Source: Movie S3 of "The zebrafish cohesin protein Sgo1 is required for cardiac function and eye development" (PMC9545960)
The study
Shugoshin 1 (Sgo1) protects the cohesin complex from early removal from chromatids during cell division. A homozygous missense mutation in human SGO1 causes chronic atrial and intestinal dysrhythmia (CAID). The authors made a zebrafish sgo1 mutant with CRISPR/Cas9 (17 bp deletion in exon 5, frameshift and premature stop) and examined several organs of the larvae.

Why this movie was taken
It is part of the heart-function analysis. It shows one homozygous sgo1−/− larva at 5 days post-fertilization; companion movies show sgo1+/+ (S1) and sgo1+/− (S2). Single-panel, greyscale, high-speed brightfield recording with no fluorescent marker. Larvae were treated with PTU to prevent pigmentation, embedded in 0.3% agarose with the anaesthetic MS-222, and filmed at 28 °C at 150 frames per second; the movie is played in slow motion. Many file frames are repeats (about 385 distinct of 1539). No clock or scale bar is visible in the frames supplied, and the pixel size is not stated.

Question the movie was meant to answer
How does the heart beat in this larva, in rate and regularity, and how much does the ventricle change in size between its fullest and emptiest states?

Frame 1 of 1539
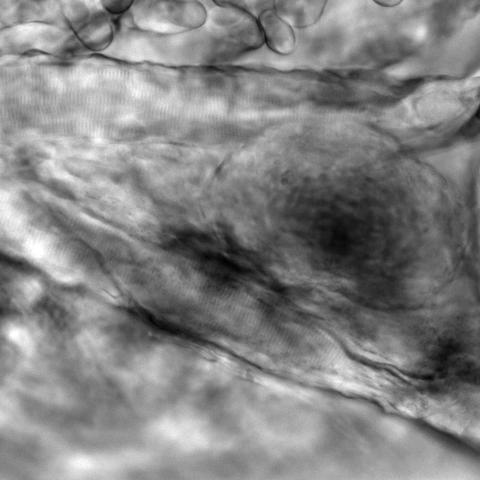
This is the heart of a living 5-day sgo1−/− larva, a two-chambered pump. Normally, pacemaker cells at the venous inflow fire, the atrium contracts and fills the ventricle, the impulse is delayed at the atrioventricular canal, and the ventricular cardiomyocytes then shorten together, ejecting blood through the bulbus arteriosus to the gills and body. Valves keep the flow one-way.

The large rounded chamber is probably the ventricle: one end abuts a pale tapering tube that is probably the bulbus arteriosus and ventral aorta, and the other end is a free wall facing a clear space, probably pericardial fluid. A paler rim, probably myocardium, surrounds a dark core. Red cells in the lumen may contribute to the darkness, but tissue lying over or under the heart could also cause it, so the core should not be read as blood volume. The atrium cannot be identified here. Cross-striated skeletal muscle flanks the heart; its sarcomeres are sharply resolved, as expected of still, anaesthetised muscle.

The broad, round outline suggests a ventricle that is well filled, at or near diastole, but one frame cannot fix the phase. The recording will test whether beats come at regular intervals and how far the ventricle empties. Human SGO1 mutation causes dysrhythmia, so slow or uneven pacing is a possibility here, but MS-222 can itself depress the heart, which makes the sibling movies the necessary comparison.

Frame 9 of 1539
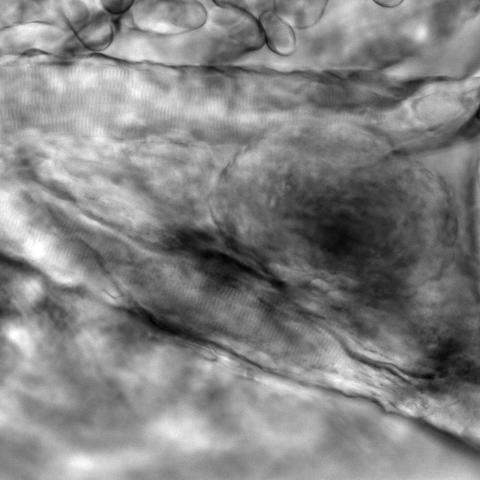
The ventricle has begun to contract. Its outline draws in on opposite sides at once: the free wall beside the clear pericardial space retracts, the margin facing the outflow tube shifts toward the chamber's centre, and the border near the flanking muscle recedes. The skeletal muscle stays in place, so this is the heart's own motion rather than body drift. This is probably early ejection, after calcium release has started cross-bridge cycling in the cardiomyocytes, with the shortening ventricle pulling on the base of the bulbus.

The dark core persists, so it cannot show how much blood has left. A notch separates a paler dome from the darker region next to the pericardial space and could suggest two overlapping chambers. However, margins that retract together on opposite sides fit one chamber, the ventricle, better than an atrium emptying into a neighbour, and the notch lies where an oblique strand of tissue crosses the outline. The interval is about 50 ms if the file keeps its 150-per-second timing, too short to judge rate or regularity.

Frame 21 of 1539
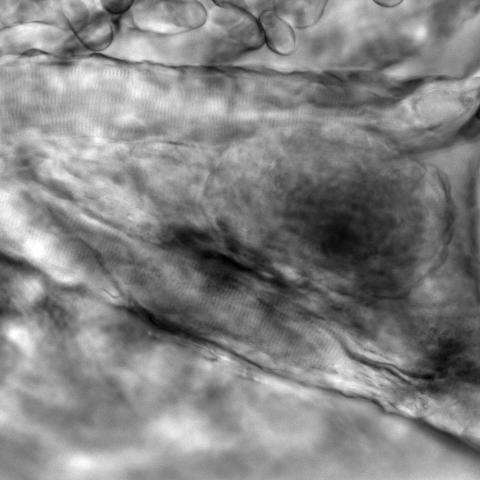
The ventricle is finishing its contraction and starting to relax. Its free wall keeps drawing inward, its nearby border becomes tighter and better defined, and then the wall pauses at its innermost position. This slow shortening is probably ejection into the outflow tube. Meanwhile the margin facing the outflow tube, pulled inward earlier, returns outward. Late filling of an elastic bulbus, which in fish expands with each stroke and recoils (PMC8596013), could push it back, as could passive recoil of the tissue.

At the very end the dome's flank beside the notch begins to spread against the skeletal muscle, while the free wall is still innermost. That suggests relaxation and filling begin near one side of the chamber before the free wall is released. One margin advancing while the other retracts could be mistaken for an atrium filling a ventricle, but the two need not belong to different chambers.

The free wall now shows a double contour with a paler band inside, perhaps because shortening cardiomyocytes thicken it or because blood has withdrawn from it. The interval lasts about 80 ms at 150 file frames per second.

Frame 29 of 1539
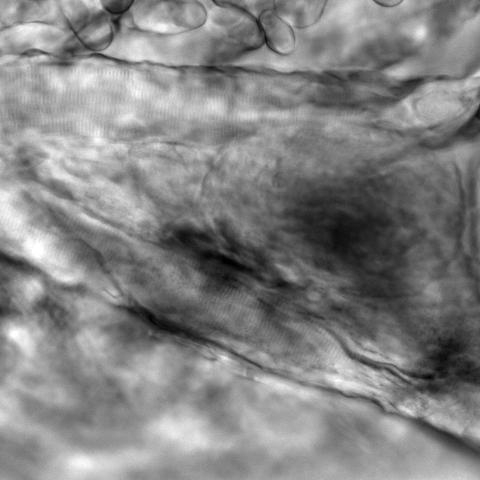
The ventricle has passed from contraction into rapid filling. Its free wall moves outward and narrows the pericardial space, and the wall's creased double contour unfolds into a smoother, nearly straight edge, as expected when incoming blood stretches a slack wall. The dome's flank has risen at the same time, while the margin facing the outflow tube holds its position or shifts slightly outward, so the heart is not simply sliding toward the pericardial space. The contents look smeared, which fits fast-moving red cells.

A contracting atrium is the likely source of this blood, but the atrium is hidden or overlapped and its contraction cannot be seen. Elastic recoil of the relaxing wall could also help draw blood in.

A dark oblique strand now lies across the widened outline between dome and free wall. It is probably overlapping tissue that the expanding chamber moves past, though an edge of the atrium is possible. The reversal took about 50 ms, and no complete beat has yet been seen.

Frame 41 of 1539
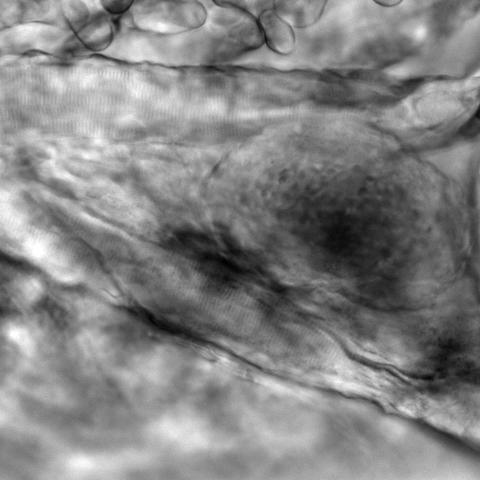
The ventricle completes its rapid filling, is nearly still at its fullest state, and then begins the next contraction. Early in the interval its creased free wall springs outward into one smooth arc while the lower border advances with it; after that the outline changes only slightly. Blood arriving under pressure would stretch a relaxed wall in this way, and contraction of the unseen atrium is the likely source. Inside the chamber, separate grains become visible, probably red cells that have slowed enough to be sharp, although a change of focal level could help.

The smooth contour runs from the dome past the oblique strand to the free wall, which supports a single chamber, the strand being overlapping tissue.

By the end, the upper free wall draws back slightly, widening the adjacent pericardial space, and the margin facing the outflow tube starts to move inward, probably the onset of ventricular systole. The brief stillness before it may include the atrioventricular delay. The interval lasts about 80 ms. From the first image to this similar state the heart has gone through almost one cycle, too little to judge rhythm.

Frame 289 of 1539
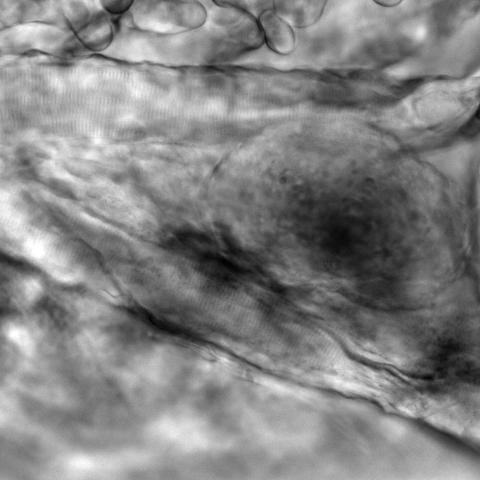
The heart is repeating a coordinated beat, about six in this interval, and refilling to nearly the same size. In each beat the ventricle's free wall draws inward and creases, pauses near its smallest extent, then springs out and smooths as blood refills the chamber. Shortening takes longer than the outward recoil, which fits ejection against resistance followed by rapid filling of relaxed muscle.

Blood movement identifies the chamber. The region of changing red-cell texture inside it shrinks as the wall draws in, while such texture strengthens in the pale tube at its opposite end. This is what a ventricle emptying into the bulbus would do, and it settles which chamber owns the free wall. The closing outline nearly matches the earlier fullest state, while the red-cell pattern differs, as expected if blood is exchanged each beat.

The dark core stays in place throughout, so it is probably overlapping tissue rather than a measure of retained blood. Each beat lasts about 41 file frames, or 0.28 s at 150 per second, close to 217 beats per minute and plausible for this heart. The interval shows no progressive failure.

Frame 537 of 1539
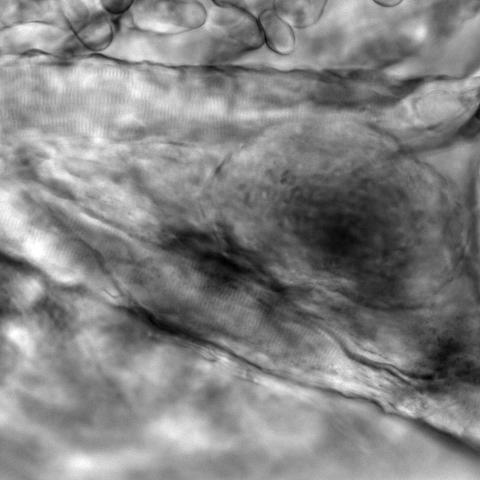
The heart is still cycling through the same coordinated contraction and refilling, with no visible loss of pumping after six more beats. In the latest beat, the ventricle's free wall moves in gradually as a pale band opens between it and the dark core, probably from wall thickening or blood leaving that region. The wall then springs outward much faster than it shortened. The blood looks smeared during this recoil and grainy again at the widest state, supporting the idea that red cells rush in and then slow.

At a matched phase, just after the fullest state, the outline and pericardial space are almost unchanged, so the ventricle is neither progressively dilating nor failing to refill. The individual beats in the interval are all close to 0.28 s with none missing, which points to steady pacemaker firing and reliable conduction. Red-cell texture again shrinks inside the chamber and strengthens in the outflow tube once per beat, so each contraction moves blood forward. The dark core does not change with emptying and cannot serve to estimate it.

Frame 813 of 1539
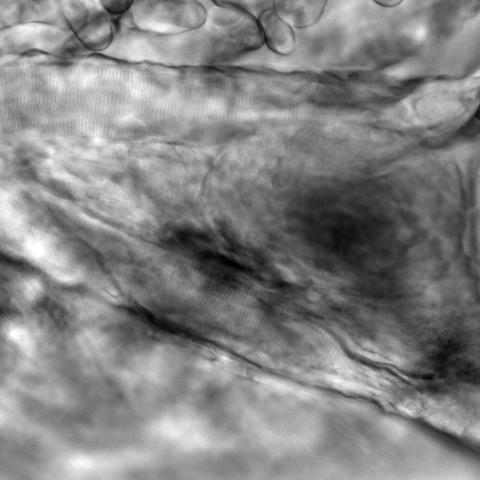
The heart keeps the same beat: the ventricle's free wall shortens gradually, pauses briefly at its smallest extent, then springs outward as the chamber refills. At matched phases the filled outline and pericardial space look the same as before. Each of the six to seven beats since the last comparison lasts close to 0.28 s, with no pause or dropped beat. This suggests steady pacemaker firing with conduction succeeding each time.

The dome keeps a rounded crest while the free wall draws in and creases, because the whole outline has become smaller and rounder in systole. As filling begins, the dome's flank spreads first and the free wall follows a few hundredths of a second later, so the crest flattens under the oblique strand while the wall is still near its innermost position. This stagger could be mistaken for two chambers working in alternation, but both margins end by expanding together, as one ventricle filling from its inflow side toward the free wall would. At the close of the interval the free wall is moving out and the blood is smeared, so the ventricle is in rapid filling. The atrium that probably drives it stays hidden.

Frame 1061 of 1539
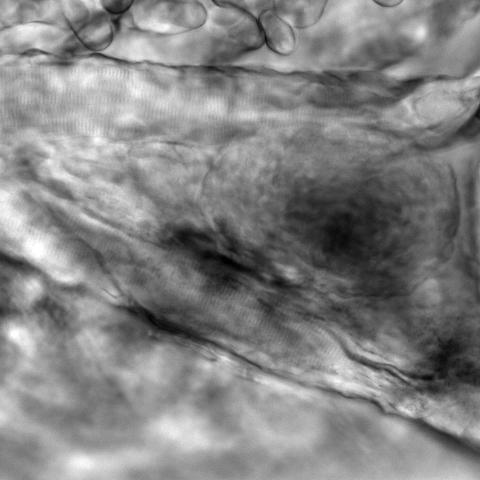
The heart is still pumping with the same order and strength of movement, so this interval shows neither progressive slowing nor dilation. The widening, blood-smeared state of early ventricular filling returns almost unchanged six beats later, each beat lasting close to 0.28 s. Beats measured one by one differ by only about 1 per cent, so early and late beats are not cancelling each other out.

The latest beat shows the cycle in full. The ventricle fills to a smooth arc with grainy, probably slowed red cells, then its free wall and outflow-facing margin draw in while the outline rounds up, as blood is ejected into the outflow tube. The dome's crest then begins to flatten while the free wall is still creased and close to its innermost position. This marks the turn from contraction to filling: the flank is released slightly before the free wall. A simple swing of the heart fits less well, because the margins retract together early in the contraction and later expand together. The ventricle is now starting to refill. Its emptying can be judged from the outline and the blood texture, though the lumen's edge is not directly resolved.

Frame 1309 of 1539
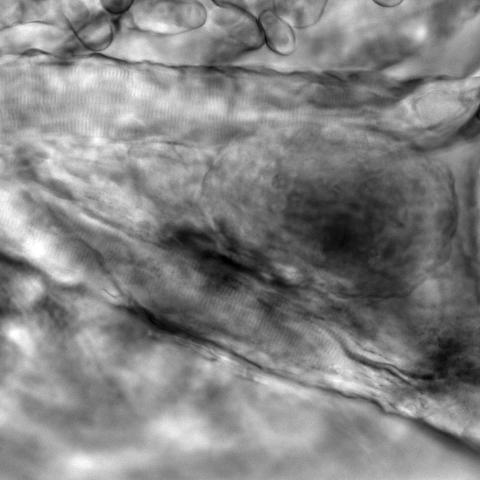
The heart remains in the same steady working state: at a nearly matched phase, the ventricle's free wall, dome and pericardial space are almost unchanged after about six more beats, each still close to 0.28 s. The current phase is slightly earlier in refilling, a difference small enough to come from sampling. No beat in the interval is missing or clearly early or late, so pacemaker firing and conduction are keeping pace.

The latest beat again shows one chamber emptying and filling. The ventricle fills quickly to a smooth arc, then empties more slowly as its outline becomes small, tall and round and red-cell texture strengthens in the outflow tube. The dome's crest then flattens abruptly while the free wall is only starting to move outward, probably the first part of ventricular filling, driven by an atrial contraction that cannot be seen.

At 150 file frames per second the rate is about 217 beats per minute, plausible for an anaesthetised larva at this age. The shrinking red-cell region shows that the ventricle empties substantially on each beat, although its exact end-systolic volume cannot be read from this view.

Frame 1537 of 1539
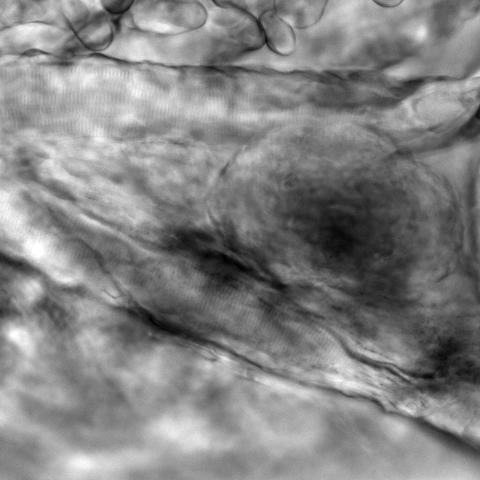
The heart ends the recording still beating in the same order, caught part-way through ventricular ejection. In the last full beat, the ventricle's free wall draws in and creases as the outline rounds up. The dome's crest then flattens as filling begins, the wall springs outward a few hundredths of a second later, and grainy red cells fill the widened chamber. By the close the wall is drawing in again, the dome is regaining its rounded crest and the outflow-facing margin has been pulled inward, consistent with contraction all round the ventricle.

About five and a half beats fit this interval, and about 37 fit the whole recording. Each lasts 0.28 s with a scatter of about 1 per cent and no drift, giving 217 beats per minute at 150 file frames per second. This larva therefore shows no dysrhythmia over some 10 s. The inner region of changing red-cell texture shrinks to less than half its fullest area on each beat, a rough sign of good ejection rather than a volume measurement. The atrium stays hidden, so atrial rhythm is inferred only from regular ventricular filling, and whether losing Sgo1 alters rate or output needs groups of siblings.

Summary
A fish heart pumps by alternation: pacemaker cells fire at the venous inflow, the atrium contracts to fill the ventricle, and after an atrioventricular delay the ventricle ejects into the bulbus arteriosus. This larva's heart repeated one coordinated cycle throughout. The large chamber, dome and free wall together, is very probably the ventricle: it abuts the outflow tube, and as it shrinks, red-cell texture fades inside it and strengthens in that tube. Frames 1, 41, 289 and 537 catch the start of contraction just after the fullest state, and frame 1537 catches mid-ejection. Near frame 21 the free wall is creased and innermost as relaxation begins; frames 29, 813, 1061 and 1309 show the ventricle refilling, flank first and free wall next. The atrium is hidden or overlapped. About 37 near-identical beats are resolved, each about 41 file frames. At 150 file frames per second that is 0.28 s per beat over about 10 s.

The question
The movie answers much of it. Rhythm is clearest: successive beats differ by about 1 per cent, with no pause, dropped beat or drift. The rate is about 217 beats per minute if file frames keep 150-per-second timing, which the continuous, unrepeated motion supports. Ventricular size change is only approximate. The outline shortens by roughly one-eighth between outflow and free wall, and the inner region of changing red cells falls from its fullest to less than half that area. That region depends on blood speed and focus as well as size, so it is not an ejection fraction. Timed the same way, the single wild-type sibling beats at about 239 per minute and the single heterozygote at about 126, both regularly. This homozygote is therefore close to the wild type, but one fish per genotype, in different views, cannot show whether losing Sgo1 matters.

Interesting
First, this homozygous larva shows no dysrhythmia, although human SGO1 mutation causes it. Later onset is one explanation: patients are healthy at birth, and symptoms usually begin years later (PMC12611616). Maternal Sgo1, genetic compensation, or a difference between losing the protein and the human missense change are others. The regularity is fairly certain, but one anaesthetised larva over seconds proves little. Longer recordings of many siblings, maternal-zygotic mutants and adult electrocardiograms would test it.

Second, the ventricle contracts slowly, over roughly 0.15 s, and then springs out in about half that time. The wild-type sibling does the same, and there the atrium can be seen emptying as the ventricle expands, so atrial contraction probably drives filling in the mutant too, perhaps helped by elastic recoil. I am confident of the asymmetry, less so of its cause. Red-cell tracking with a myocardial membrane reporter, with and without reduced blood volume, could separate them.

Third, the margin facing the outflow tube is pulled inward early in contraction and returns outward before the free wall relaxes, again as in the wild type. The ventricle may stretch the bulbus, which then fills and recoils, or the heart may twist. I am fairly sure of the movement and unsure of its meaning. Light-sheet imaging with chamber-specific reporters would measure each volume; calcium imaging would time activation.

